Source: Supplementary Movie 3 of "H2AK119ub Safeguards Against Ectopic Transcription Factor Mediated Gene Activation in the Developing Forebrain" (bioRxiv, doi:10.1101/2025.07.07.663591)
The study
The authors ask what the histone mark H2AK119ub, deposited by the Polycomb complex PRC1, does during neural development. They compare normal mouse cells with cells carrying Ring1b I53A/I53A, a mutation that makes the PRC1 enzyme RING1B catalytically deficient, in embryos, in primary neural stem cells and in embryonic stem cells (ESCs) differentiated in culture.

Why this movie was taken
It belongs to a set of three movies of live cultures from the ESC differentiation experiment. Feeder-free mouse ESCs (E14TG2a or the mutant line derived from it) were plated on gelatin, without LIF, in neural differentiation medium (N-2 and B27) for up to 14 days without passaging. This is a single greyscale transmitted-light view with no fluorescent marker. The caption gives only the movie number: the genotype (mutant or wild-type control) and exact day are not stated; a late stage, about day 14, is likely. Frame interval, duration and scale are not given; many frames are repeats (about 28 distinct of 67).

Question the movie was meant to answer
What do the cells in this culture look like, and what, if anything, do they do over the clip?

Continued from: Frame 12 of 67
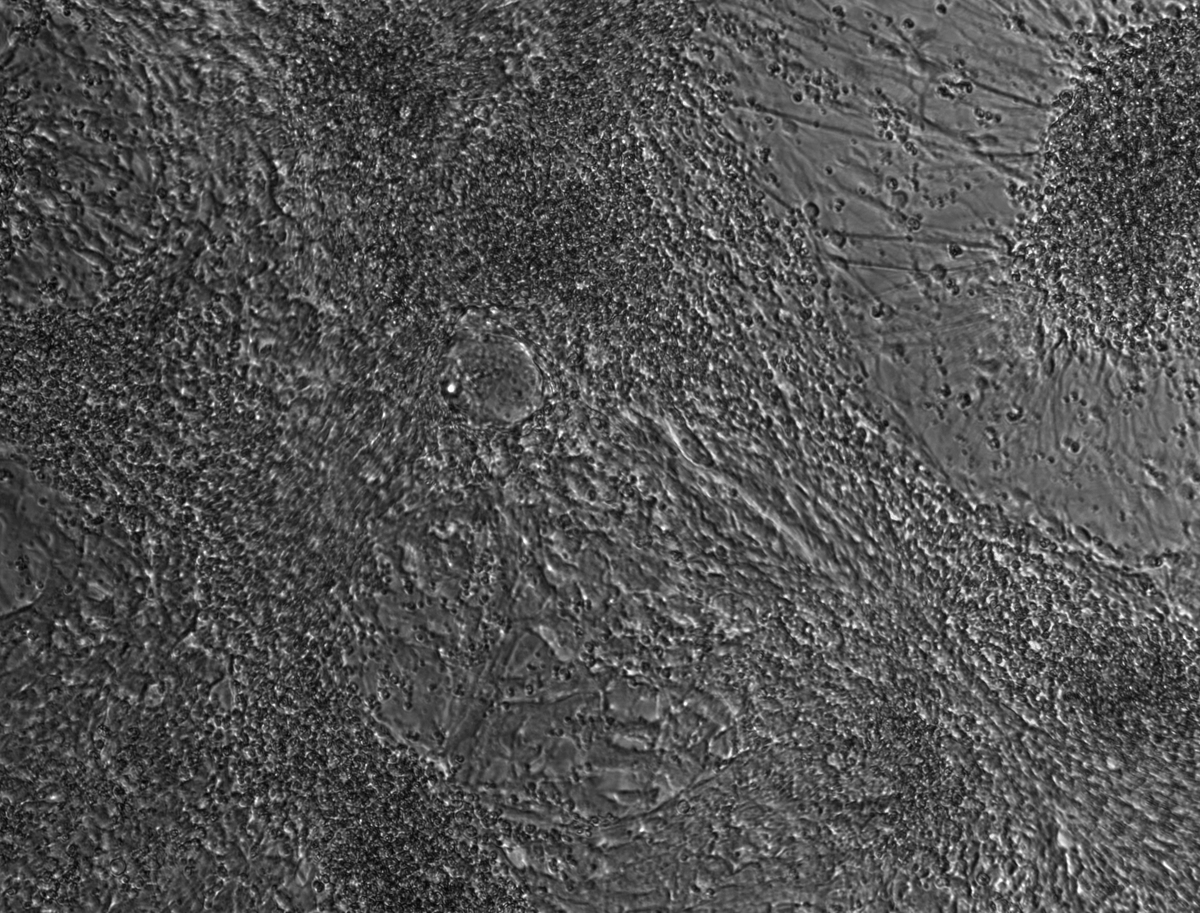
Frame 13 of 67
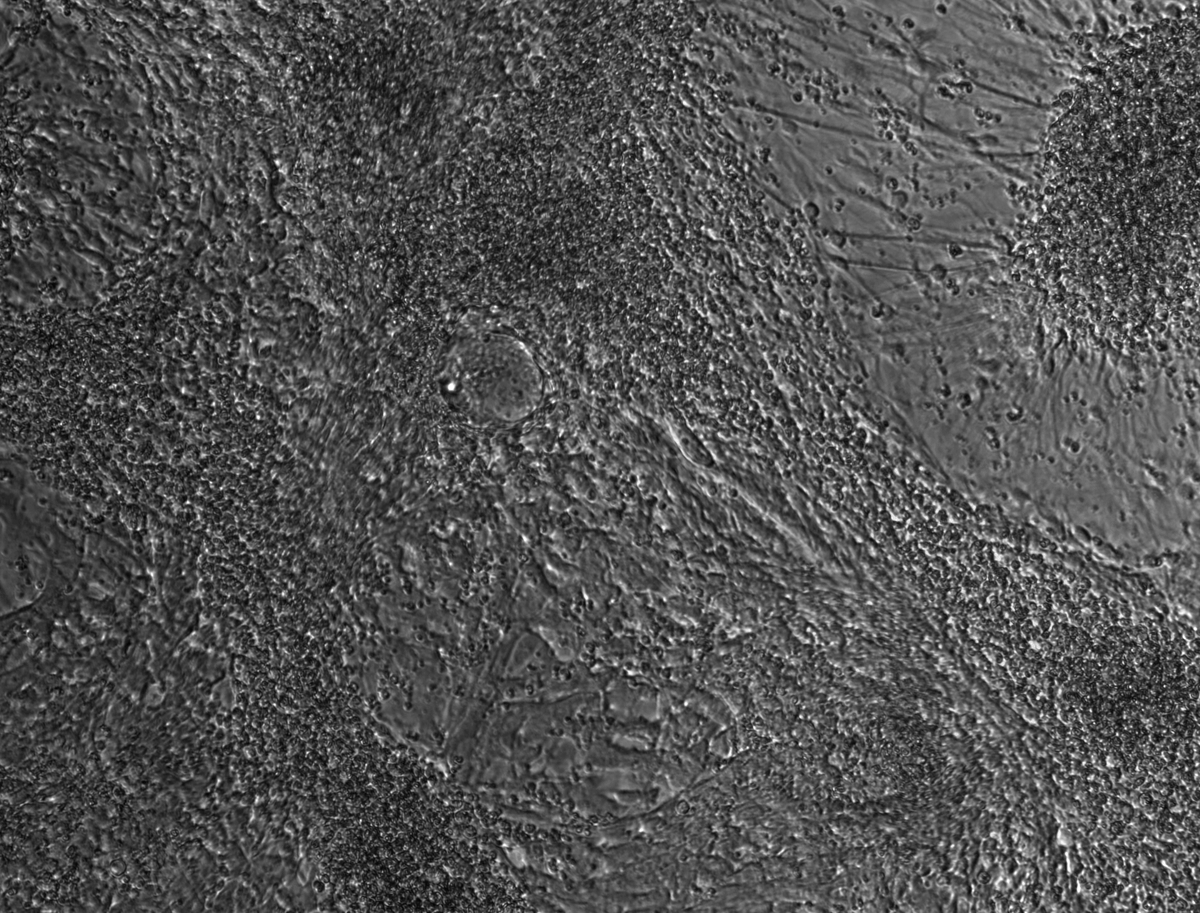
The contraction is at its turning point, with the right side of the culture still near full shortening while the left begins to let go. Cells in the upper part of the stream right of the cyst, and those farther out to its left, are resolved again. The lower-right cells have reached their farthest displacement, the band beside the cyst has already passed its peak, and the thin far-left tissue is almost home. Motion now shows as streaks bending in an arc beside the lower stream, and as a patch of the upper central mound.

Far left first, then the band, then the lower right matches the earlier order of recovery, so the sequence probably reflects fixed wiring and mechanics: excitation following the same coupled paths, or softer regions responding later. This weakens the idea of independent groups beating out of step.

The band left of the cyst still smears here, whereas it was sharp at the comparable stage earlier. This frame probably catches the beat slightly later, once the band's recoil has begun, so the difference need not mean a different beat. The cyst is still drawn in, with its bright spot on the rim. Heart-like muscle remains the best fit, unproven without markers.

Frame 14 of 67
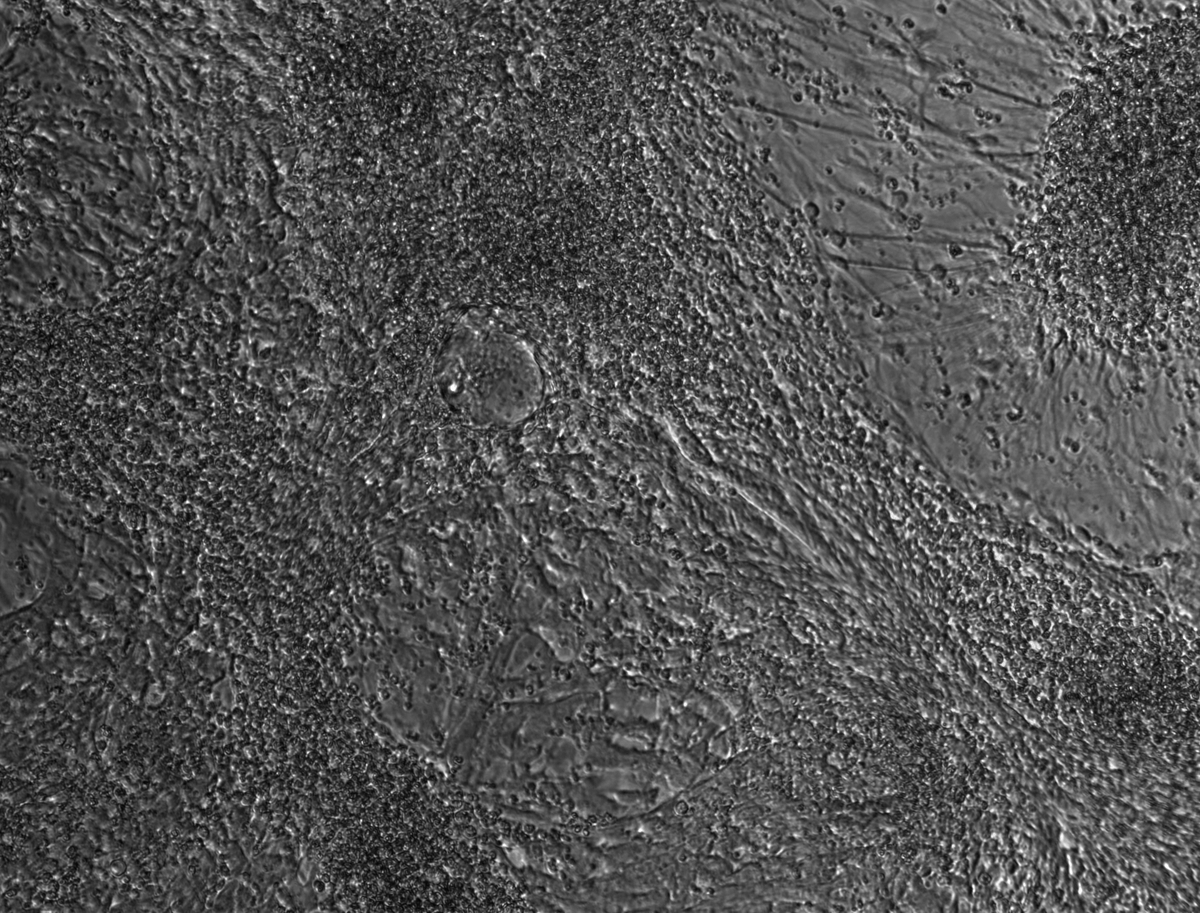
The contraction is releasing everywhere, and tissue farther down the stream is the last to return. The cyst's upper-left contour, drawn inward during the last two frames, has rounded out again, leaving its bright spot inside the rim instead of on it. The spot itself has hardly moved, so the wall probably sprang back elastically as the surrounding pull eased. The band to the cyst's left and the upper central mound have mostly sharpened, though some diagonal smearing persists below and to the left.

Cells in the stream running from the cyst toward the lower mound, and beyond it at the lower right, streak again. They have come back about two thirds of the way from the last frame's position, so this late streaking is recoil, as expected when calcium falls and myosin lets go, and not delayed shortening.

The frame closely reproduces frame 1, in both streaking and position of the tissue, so the movie opened late in an earlier beat. My proposed sequence is also supported: the same regions lag in the same order. Cells left of the cyst move less than in frame 7 because this beat has been caught later in its release. A repeatable cycle strengthens the case for heart-like beating.

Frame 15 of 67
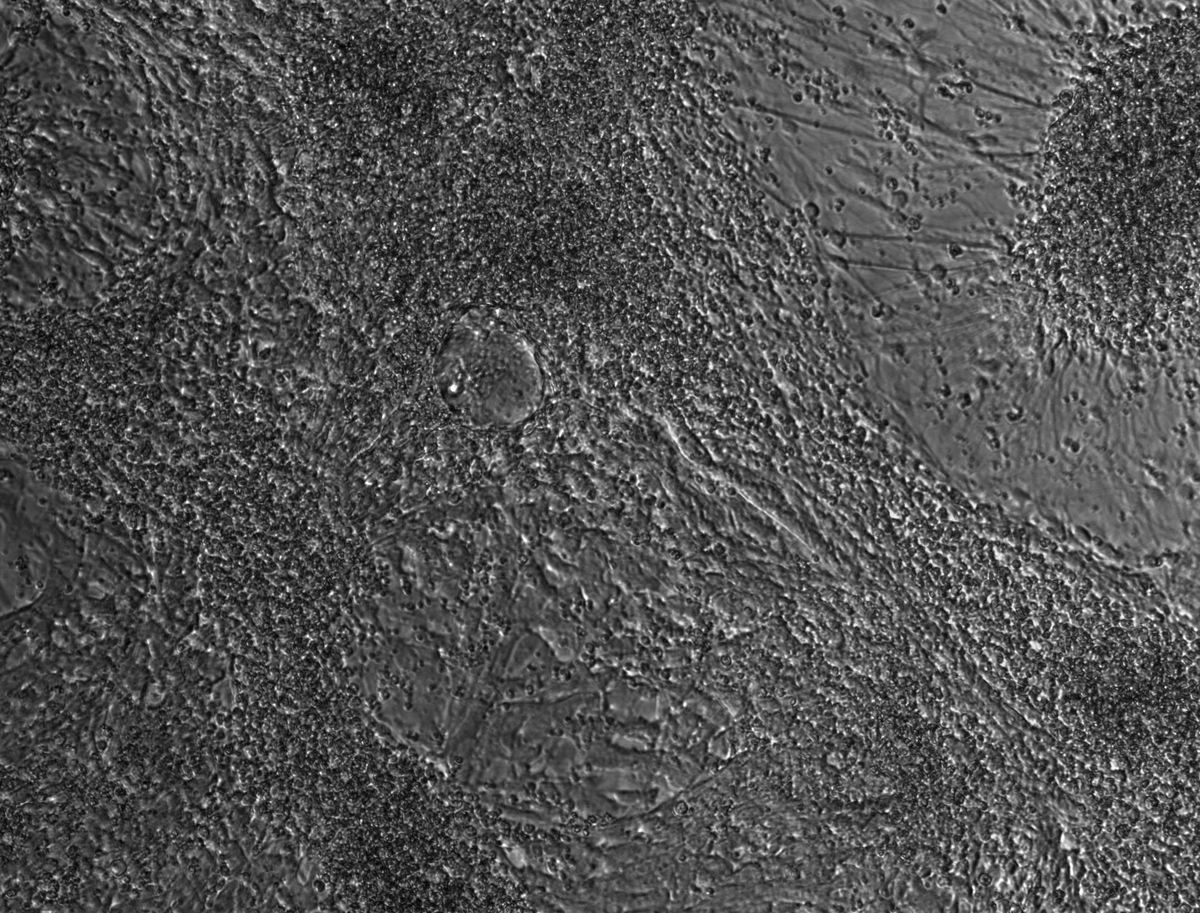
The tissue relaxes again, closing a second full cycle of contraction. Cells in the stream toward the lower mound and beyond it at the lower right, the last to be moving, are now resolved as separate rounded bodies. The bright cell there has kept its place and neighbours, and the cyst stays round, so the pull is again fully reversible. Parallel strands persist among the sharp cells, supporting real alignment along the line of pull.

Both broad bouts swept through the far left and the cyst region, ended in this stream and gave way to rest about three movie frames after they began, with their onsets seven apart. Frame 1, the tail of an earlier beat, matches frame 14 almost exactly, so two beats span thirteen frames, or about six and a half frames each. This is the first real hint of rhythm, as expected if pacemaker-like cells drive coupled, heart-like muscle; without the frame interval it gives no rate in seconds. Another bout near frame 18 or 19 would support it. Cell identity and genotype remain untested.

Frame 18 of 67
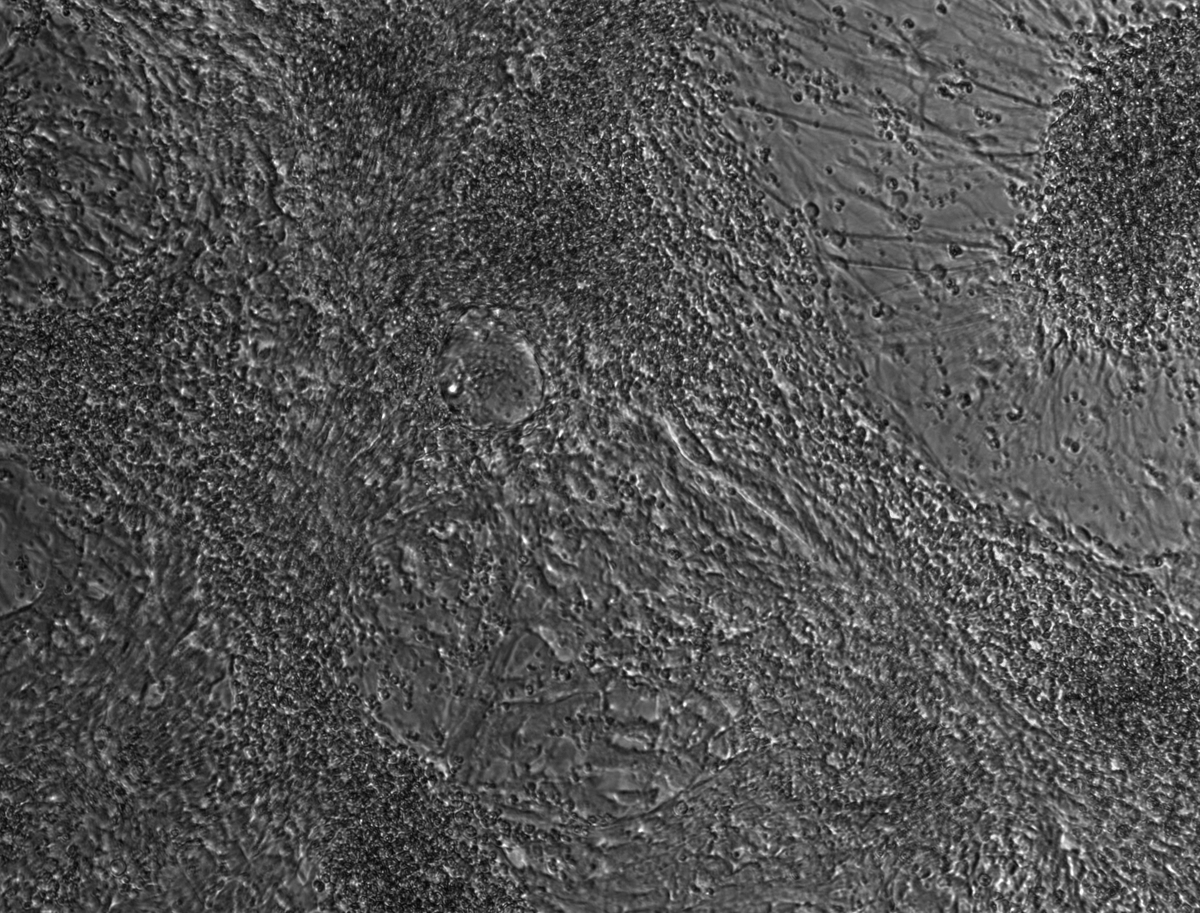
After a rest across the whole culture, the tissue begins to contract again, within the predicted window. Broad bouts now begin at frames 5, 12 and 18, an even spacing of six or seven frames. This makes rhythmic beating the best explanation, as expected if pacemaker-like cells depolarise spontaneously and drive coupled, probably heart-like neighbours; I still cannot give a rate in seconds.

Cells blur in the same regions as at frame 5, but more faintly and before they have travelled far, so the camera has caught the start of the beat. The strongest change is in the thin tissue on the far left, with the left side of the central mound and the lower stream also streaking; the flat sheet stays still. The cyst's upper edge is blurred but only slightly drawn in, so it is beginning to be pulled or squeezed passively.

Much of the stream right of the cyst, moving strongly at frame 12, is still fairly sharp. That difference fits an earlier moment in the same sequence, and there is no need for excitation to have taken another route. Early movement on the far left may mark where excitation enters this field, or only where tissue is softest.

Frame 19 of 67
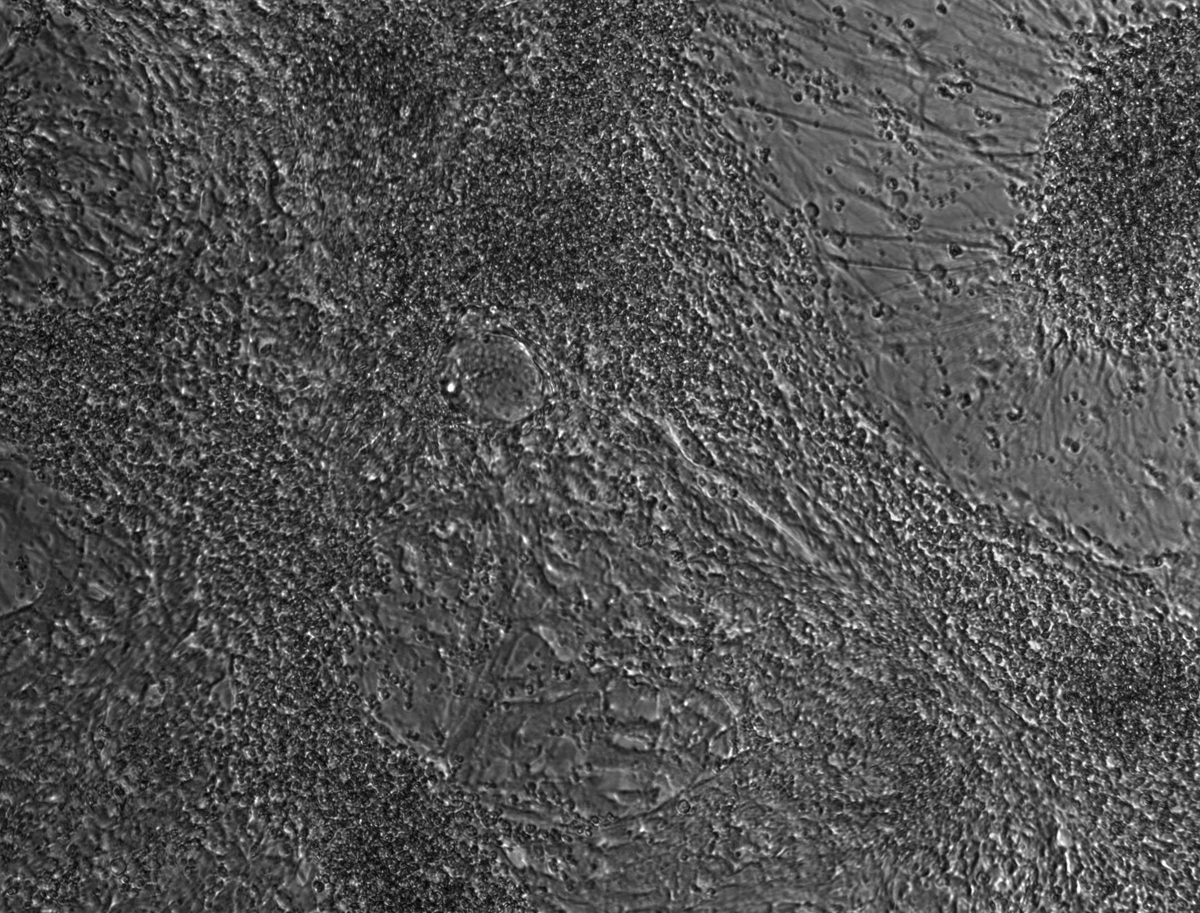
The contraction has reached about its peak around the cyst, where much of the tissue has slowed while fully displaced. Cells on the left side of the central mound, strongly smeared a frame ago, are now largely resolved, and the band left of the cyst has been carried toward it as far as in the first bout. The cyst is at its most deformed: its upper-left contour has drawn inward until the nearly stationary bright spot sits on the rim. Sharp cells in displaced positions mark the turning point of the beat, with calcium probably high and myosin bound to actin, so sharpness alone should not be read as relaxation.

Diagonal streaking persists below and to the left of the cyst and beside the lower stream, so parts of the tissue are still moving. The thin far-left tissue is already past its peak, while the lower-right cells are nearly, but not quite, at theirs.

The tissue and cyst took this same shape at frame 6, and a similar one at frames 12 and 13, which supports my reading that frame 18 caught the start of the same kind of beat. The exact route of excitation remains unknown. If the cycle is stereotyped, the cyst should round out again as the pull eases.

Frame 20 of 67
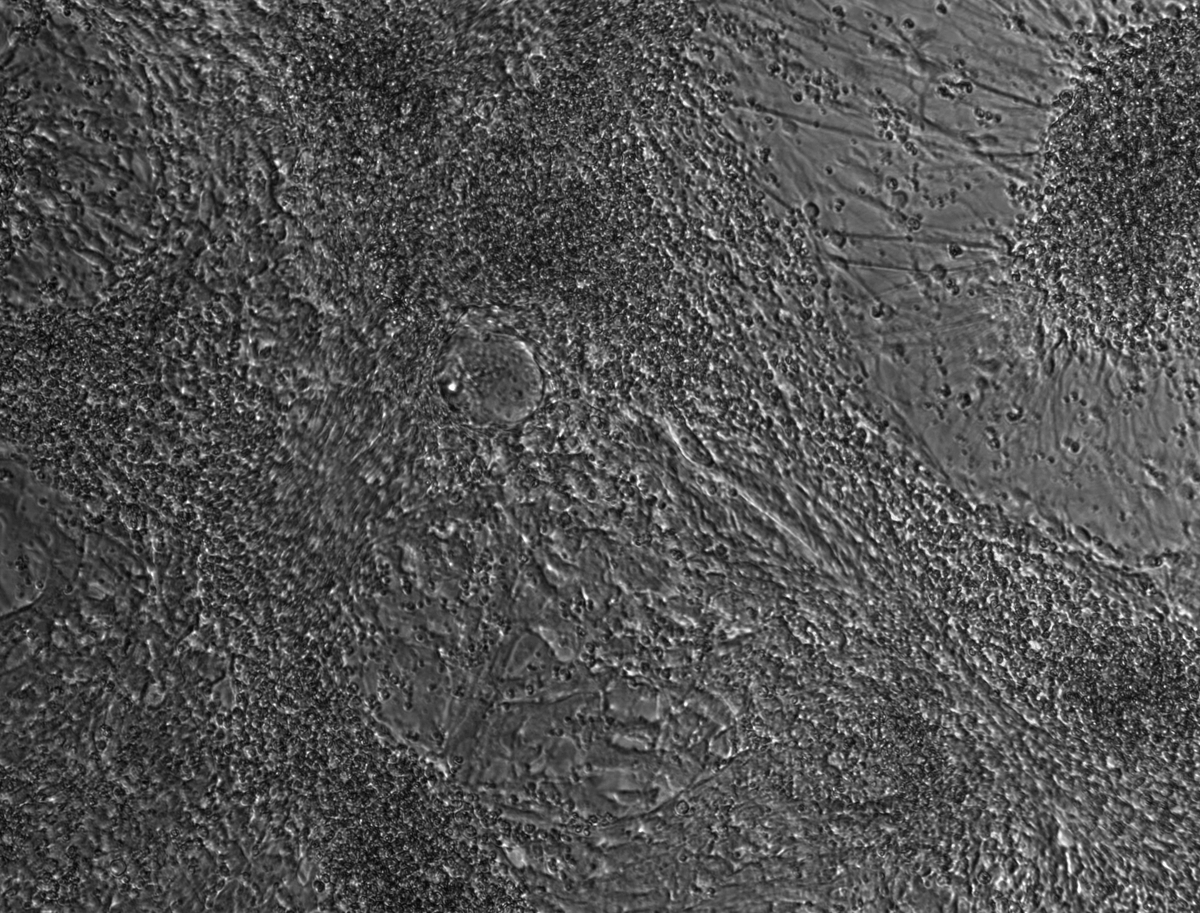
The contraction is now letting go around the cyst, as predicted. The cyst's left and upper-left wall has moved about half way outward again, leaving the bright spot inside the rim, while the spot itself has hardly moved; a drawn-in contour is still visible along the top. Cells directly below the cyst are resolved again. The band to the left and lower left of the cyst smears strongly along one diagonal.

That band has come back more than half way from its peak position, so its streaks are elastic recoil: calcium would be falling, myosin releasing actin, and stretched matrix and neighbours pulling the tissue back. Cells in the lower-right stream look sharper in part but are still strongly displaced, close to their turning point, and the tissue beside them still moves. The right side therefore lets go after the left, as in both earlier bouts.

Recovery of the cyst in this third broad bout supports a repeatable beat with its peak near frame 19, and a fixed order of release from left to right across the culture. Late excitation or slower recoil on the right could each produce it.

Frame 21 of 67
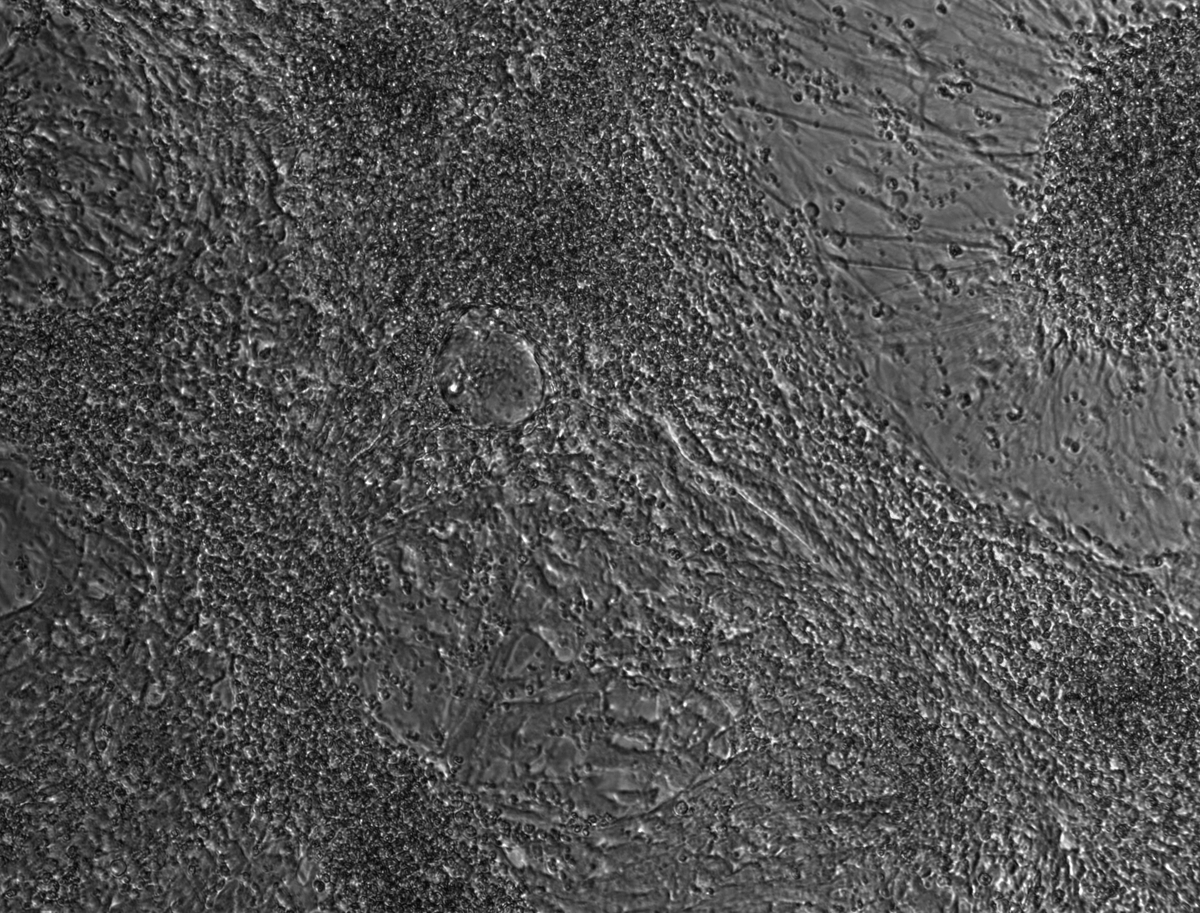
The tissue has nearly relaxed, ending the third broad bout. Cells in the band left and below the cyst, strongly smeared a frame ago, are now resolved as separate bodies. The cyst's left wall is clear and rounded, with the bright spot inside it. Cells along the lower-right stream have mostly sharpened too, and the bright cell there keeps its place and neighbours, so the tissue has again sprung back without rearranging. That stream remains slightly displaced, by about 1% of the cyst's diameter, and is once more the last region to settle.

All three bouts have now given way to near-rest about three frames after onset, and their release phases are six and a half frames apart. The small differences in where motion showed are what a camera would catch by sampling one cycle at slightly different moments. A similar course each time is what a stereotyped cycle of calcium release and removal would give in coupled, probably heart-like muscle. The missing frame interval still prevents a true timing, and neither cell identity nor genotype is shown.

